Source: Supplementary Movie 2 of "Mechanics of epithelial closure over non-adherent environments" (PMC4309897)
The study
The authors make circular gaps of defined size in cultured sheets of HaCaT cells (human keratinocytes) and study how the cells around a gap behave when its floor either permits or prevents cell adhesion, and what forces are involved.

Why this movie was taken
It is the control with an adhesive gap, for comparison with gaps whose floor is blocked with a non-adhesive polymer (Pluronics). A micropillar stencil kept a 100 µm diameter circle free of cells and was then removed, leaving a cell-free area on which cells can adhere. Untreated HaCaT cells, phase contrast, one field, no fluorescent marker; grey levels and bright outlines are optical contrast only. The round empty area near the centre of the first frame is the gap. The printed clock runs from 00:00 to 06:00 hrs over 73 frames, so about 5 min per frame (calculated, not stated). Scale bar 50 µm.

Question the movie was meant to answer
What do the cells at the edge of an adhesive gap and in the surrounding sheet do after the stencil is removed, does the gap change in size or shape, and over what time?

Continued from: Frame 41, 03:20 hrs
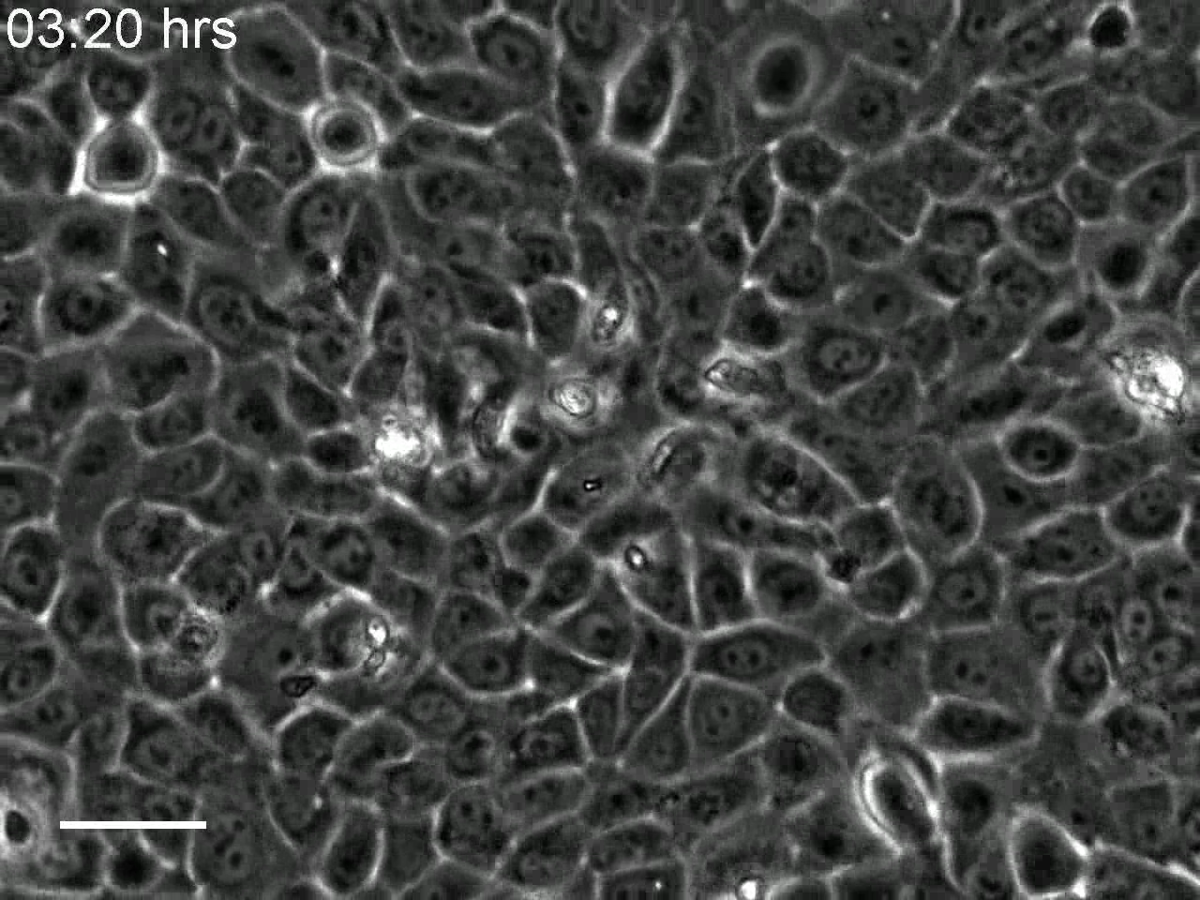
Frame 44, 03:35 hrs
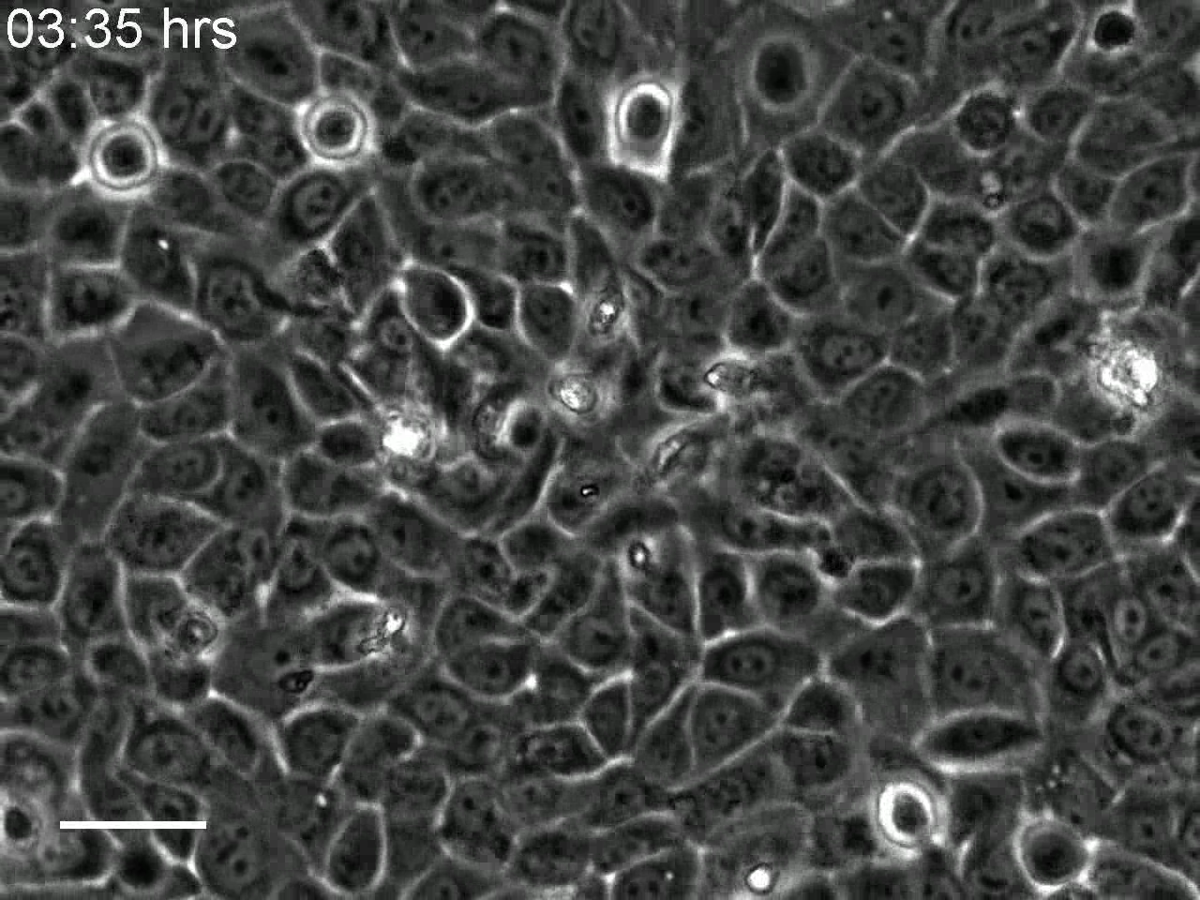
The closed site holds while more keratinocytes round up around it. The top-centre cell stays a bright-edged polygon until 03:30, then is abruptly more compact with a thick halo by 03:35. Over the same five minutes a flat cell just behind the former upper-left rim draws into a bright-edged teardrop, so rounding now reaches the tissue that bordered the gap. Mitotic entry is the likeliest cause, with cortical actomyosin tightening as adhesions loosen, though a local contraction could still reverse.

Earlier rounders support that reading: the lower-right oval and the upper-left neighbour become nearly circular, the second lower-right cell is a dark, bright-edged circle by 03:25, and the first rounded cell has stayed smooth for 30 minutes. That is compatible with metaphase, but none has cleaved.

The shrunken triangular area is now a ragged, granular patch, which suits a degenerating cell somewhat better than simple overlap. Gapward motion is largely spent: the bright-granule cell is still, and the rounded body left of the site creeps about 3–4 µm.

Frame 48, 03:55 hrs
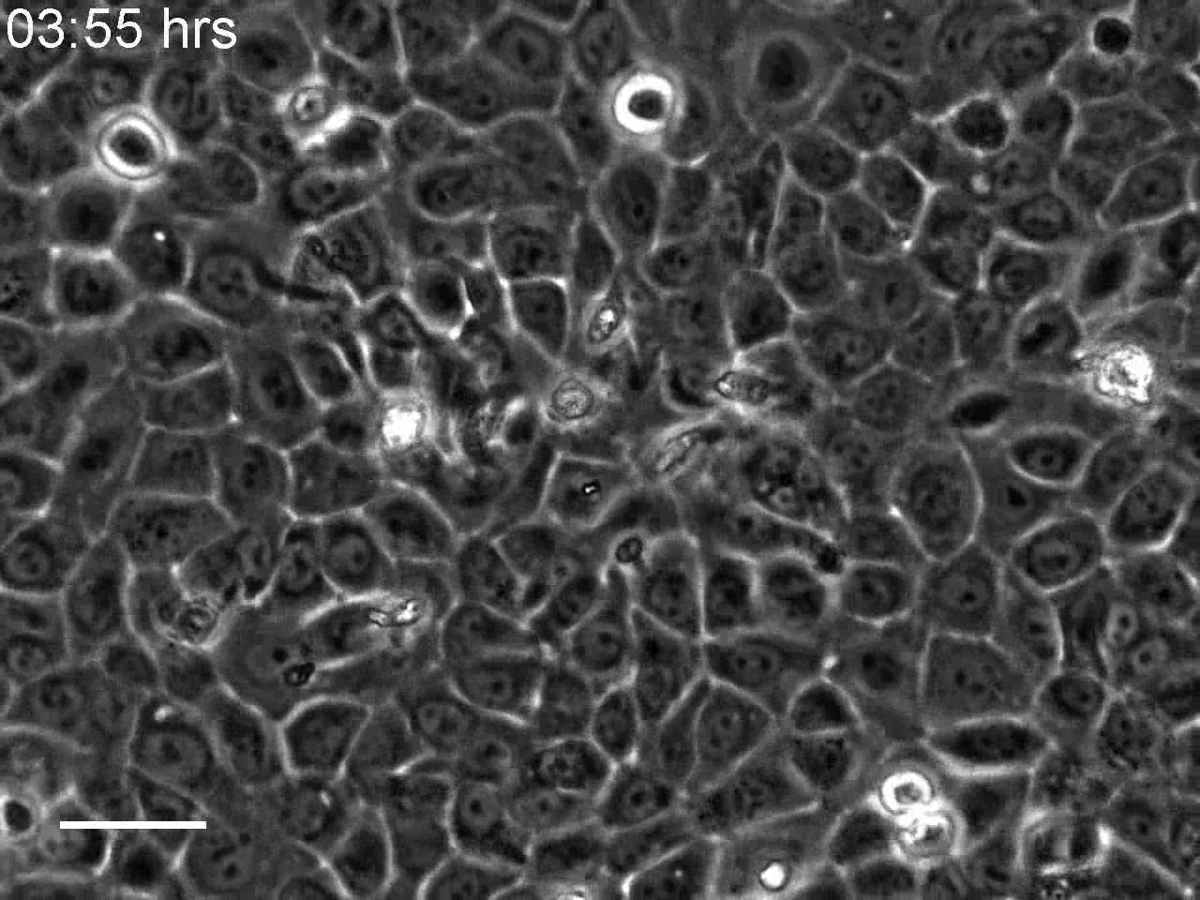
The closed sheet is now completing divisions, which settles what the rounded cells were. The first keratinocyte to round behind the upper-left edge stays round through 03:45 and is two bright bodies by 03:50, about 45 minutes after rounding up. By 03:55 one daughter is already spreading into a dark polygon, presumably rebuilding adhesions as cortical tension falls. The lower-right cell lengthens by 03:50 and is two bodies five minutes later, and the second lower-right cell shows a dividing line at 03:55. The upper-left neighbour and top-centre cell remain round and uncleaved, so entry was staggered.

The teardrop cell behind the former rim keeps a swollen, dark body with no visible nucleolus, although its bright outline now survives only on the side toward the closed site. It may be in mitosis while wedged between neighbours, or only transiently contracted; cleavage would decide. The two granular masses nearby lie within what looks like one outline, as they did before closure, so this is not evidence that a neighbour has newly engulfed a remnant.

The closed site holds, and the bright-granule cell stays put. Closure was complete before these divisions, so they did not contribute cells to it.

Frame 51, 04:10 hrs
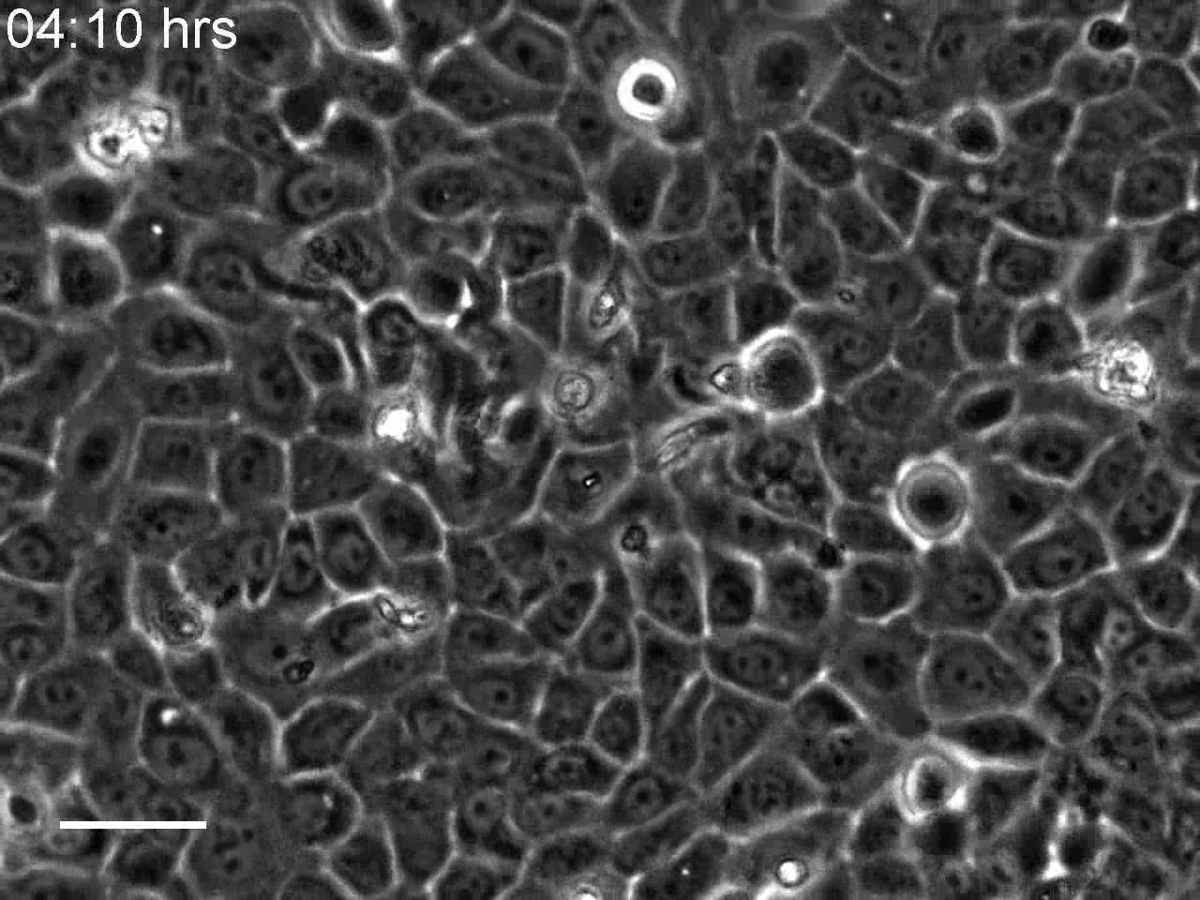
The closed sheet keeps cycling through division while its former gap stays sealed. The upper-left neighbour, round since 03:20, becomes irregular at 04:05 and is two lobed, blebbing bodies by 04:10. That is about 45–50 minutes after rounding, close to the first cell's timing, so mitosis again explains it better than apoptosis. The second lower-right cell separates into two bodies by 04:00, and these are dark and flattening by 04:10. The first cell's daughters now lie flat and dark, and one daughter of the first lower-right cell has flattened while its sister stays round, so respreading need not be synchronous. The top-centre cell remains uncleaved.

Two more keratinocytes retract their edges. A broad cell to the right of the vacuole-rich cell, about 32 by 39 µm, draws in from 04:00 and is a smooth, roughly 26 µm circle by 04:10, probably rising as cortical actomyosin stiffens and adhesions loosen. Another, beside the former upper-right rim, swells into a bright-edged dome by 04:05. Both are probably entering mitosis, though the second could still reverse. The teardrop cell stays swollen and dark. No gap opens as the others round, so neighbours apparently maintain coverage.

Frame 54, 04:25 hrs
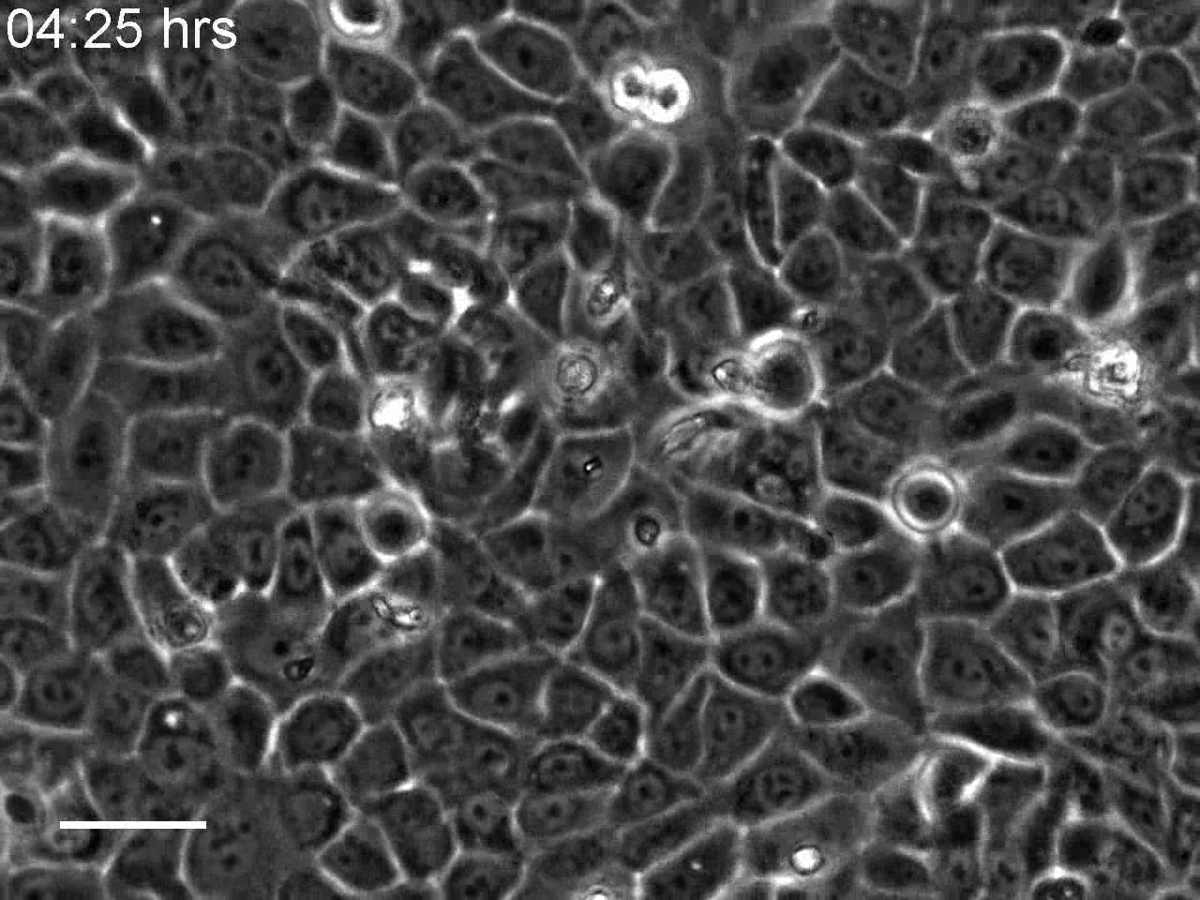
The closed sheet is finishing one wave of divisions while new keratinocytes round up. The top-centre cell elongates at 04:15 and is two joined, bright bodies by 04:20, about 45 minutes after it became compact, matching the earlier divisions. The upper-left neighbour's daughters lose their blebs by 04:15 and lie as dark polygons by 04:20, confirming mitosis; cortical tension is probably falling as adhesions re-form. The remaining daughter of the first lower-right cell flattens by 04:25.

Just below the former left rim, a polygonal keratinocyte brightens along one edge at 04:20 and is a haloed circle by 04:25; another rounds up at the top of the field. Both are probably entering mitosis. The round cell right of the vacuole-rich cell remains uncleaved, and the upper-right dome has neither rounded fully nor relaxed.

Behind the former upper-left rim, the teardrop cell is still one swollen, dark body at 04:20 and splits at 04:25 into two parts with a bright cleft between them, 50 minutes after it first drew in. That interval fits the earlier mitoses, so this is most likely a division too, completed in a cell that never became fully round. The gap stays sealed throughout.

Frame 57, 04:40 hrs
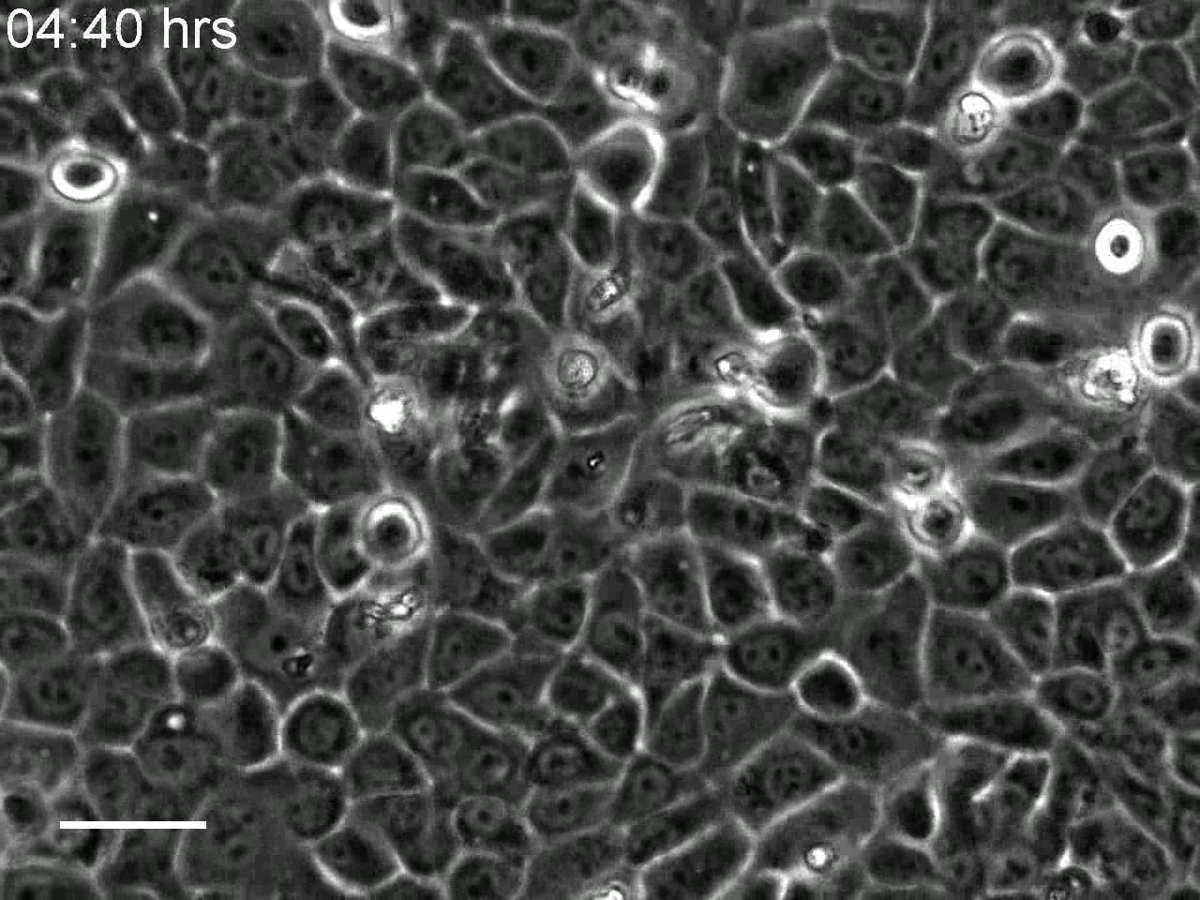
The closed sheet is completing one more division while several new keratinocytes round up. The cell right of the vacuole-rich cell is still a single circle at 04:35 and two bodies by 04:40, roughly 30 minutes after becoming fully round, somewhat faster than the earlier divisions. The top-centre daughters are flattening and losing their halos.

Four cells pull in their edges, one at the far upper left, one near the top right and two beside the bright ragged body on the right. Most are probably entering mitosis, with cortical tension rising as adhesions loosen. One of the right-hand pair is different: it rounds by 04:30 and keeps contracting to about 16–18 µm across, so rounding before death or extrusion is also possible.

Near the top-right cell, a granular keratinocyte shrinks into a bright, lobed body by 04:40, which fits apoptosis better than division.

Behind the former upper-left rim, the two products of the teardrop cell spread into flat, elongated cells on either side of a sharp bright border, as respreading daughters do, which supports division there. The gap stays sealed.

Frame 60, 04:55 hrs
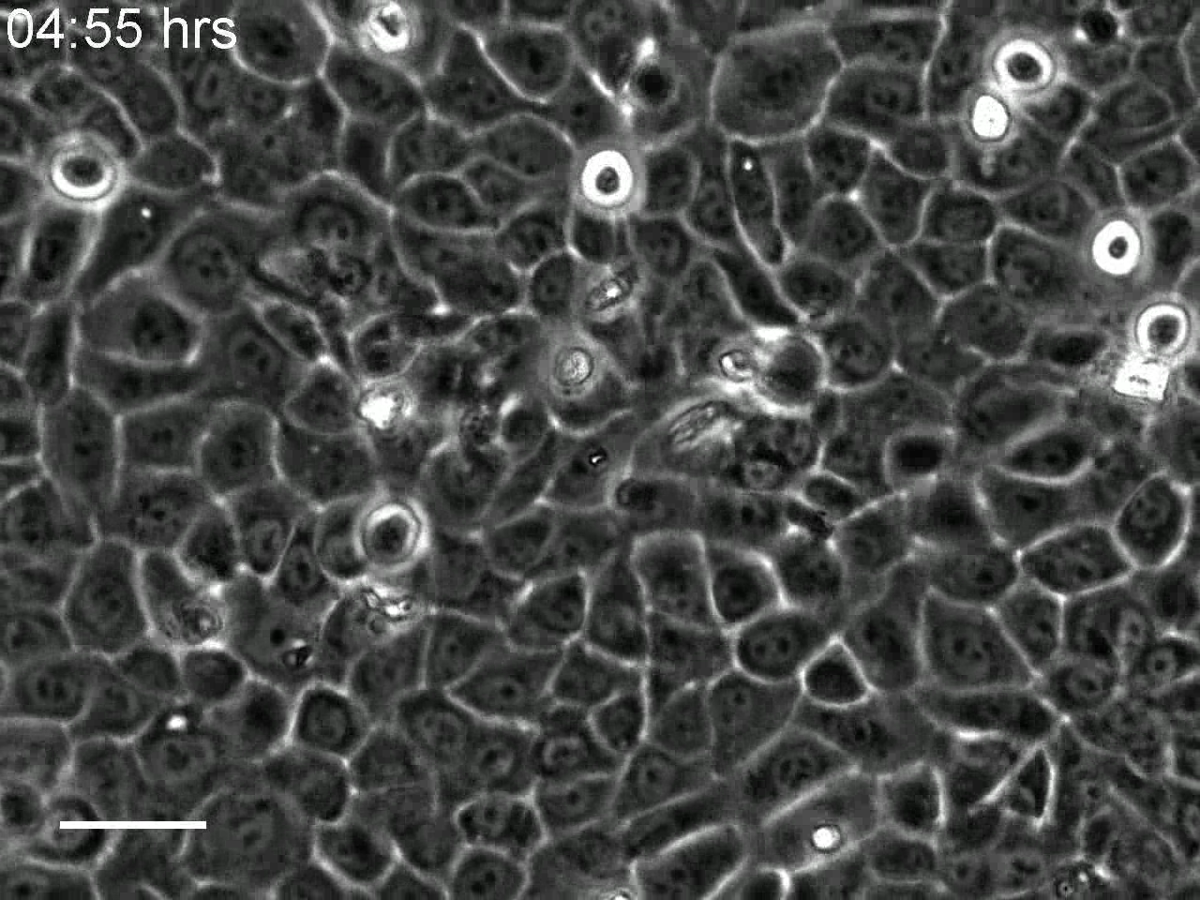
The closed sheet is respreading one pair of daughters while more keratinocytes condense. The pair to the right of the vacuole-rich cell loses its bright halos by 04:45, and by 04:50 lies as two dark, flattened cells, confirming mitosis. Re-adhesion and falling cortical tension probably drive this spreading, which takes only 5–10 minutes.

Just below the flattened top-centre daughters, a bright-edged polygonal keratinocyte about 29 µm across rounds up by 04:45 and tightens to roughly 20 µm by 04:50, probably entering mitosis. It now resembles the small round cell on the right, which has stayed smooth and intact, so compactness alone was weak evidence for death there. The top-right cell also becomes rounder, and the cell below the former left rim remains uncleaved after 30 minutes. The rounded cell at the top edge becomes a dark part and a bright, lobed part by 04:45, more likely division than simple blebbing, although it lies partly outside the view.

The granular top-right keratinocyte condenses further into a bright, compact body, supporting apoptosis. The gap stays sealed, and the bright-granule cell barely moves.

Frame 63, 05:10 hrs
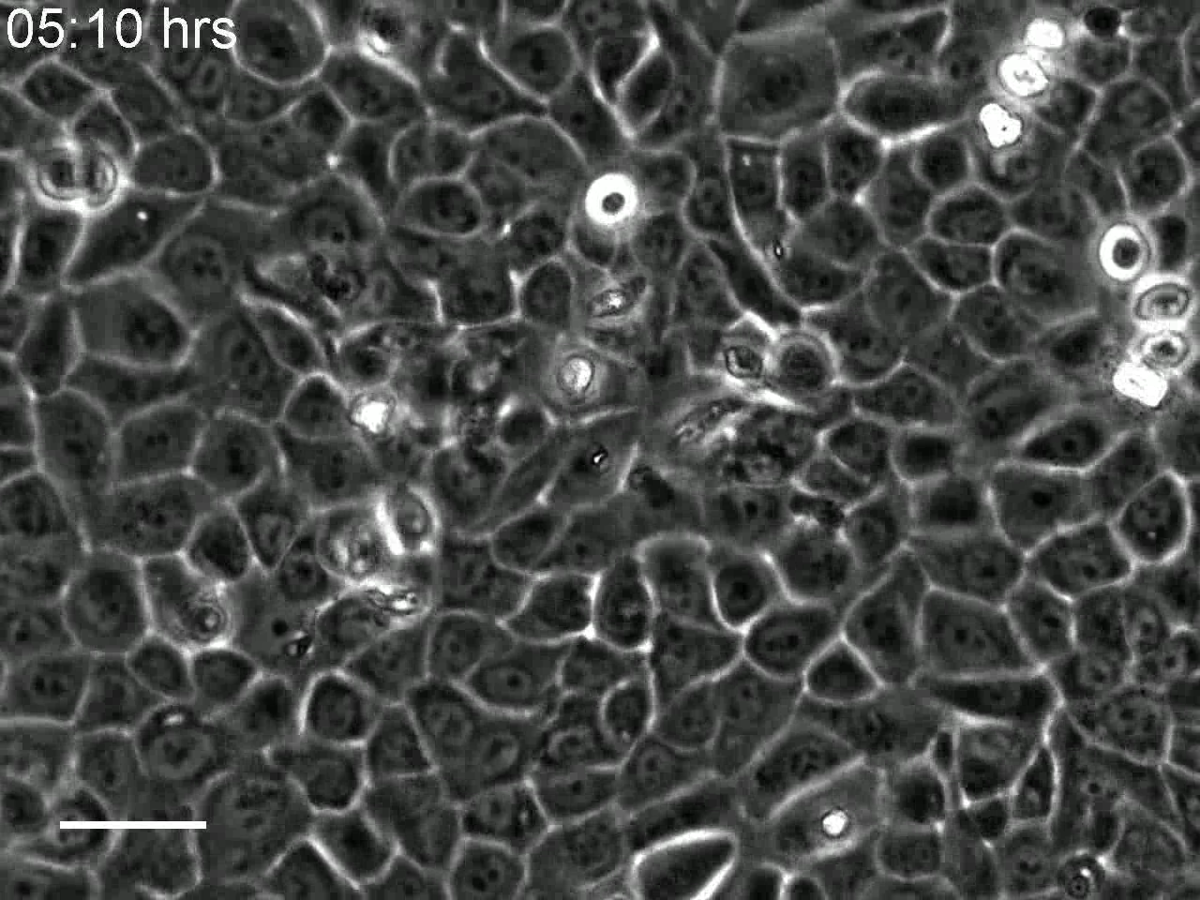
The closed sheet passes through a cluster of cleavages, showing that several recently rounded keratinocytes were mitotic. The cell below the former left rim is two bodies by 05:00, about 35 minutes after rounding. By 05:10 its daughters have largely lost their halos and share a bright border, probably re-adhering as cortical tension falls. The far upper-left cell and the cell directly above the bright ragged body are single at 04:55 and double by 05:10; the latter was already elongating at 05:05. The top-right cell also becomes two very bright, irregular bodies by 05:10, probably blebbing daughters.

The compact right-hand cell stays smooth and uncleaved, so its fate remains open. The round cell below the top-centre daughters is also uncleaved but shifts about 8 µm toward the former gap, perhaps pushed by respreading neighbours while its adhesions are reduced.

The condensed top-right body becomes more lobed without respreading, further supporting apoptosis. The gap stays sealed and the bright-granule cell is still, so these divisions proceed without reopening it.

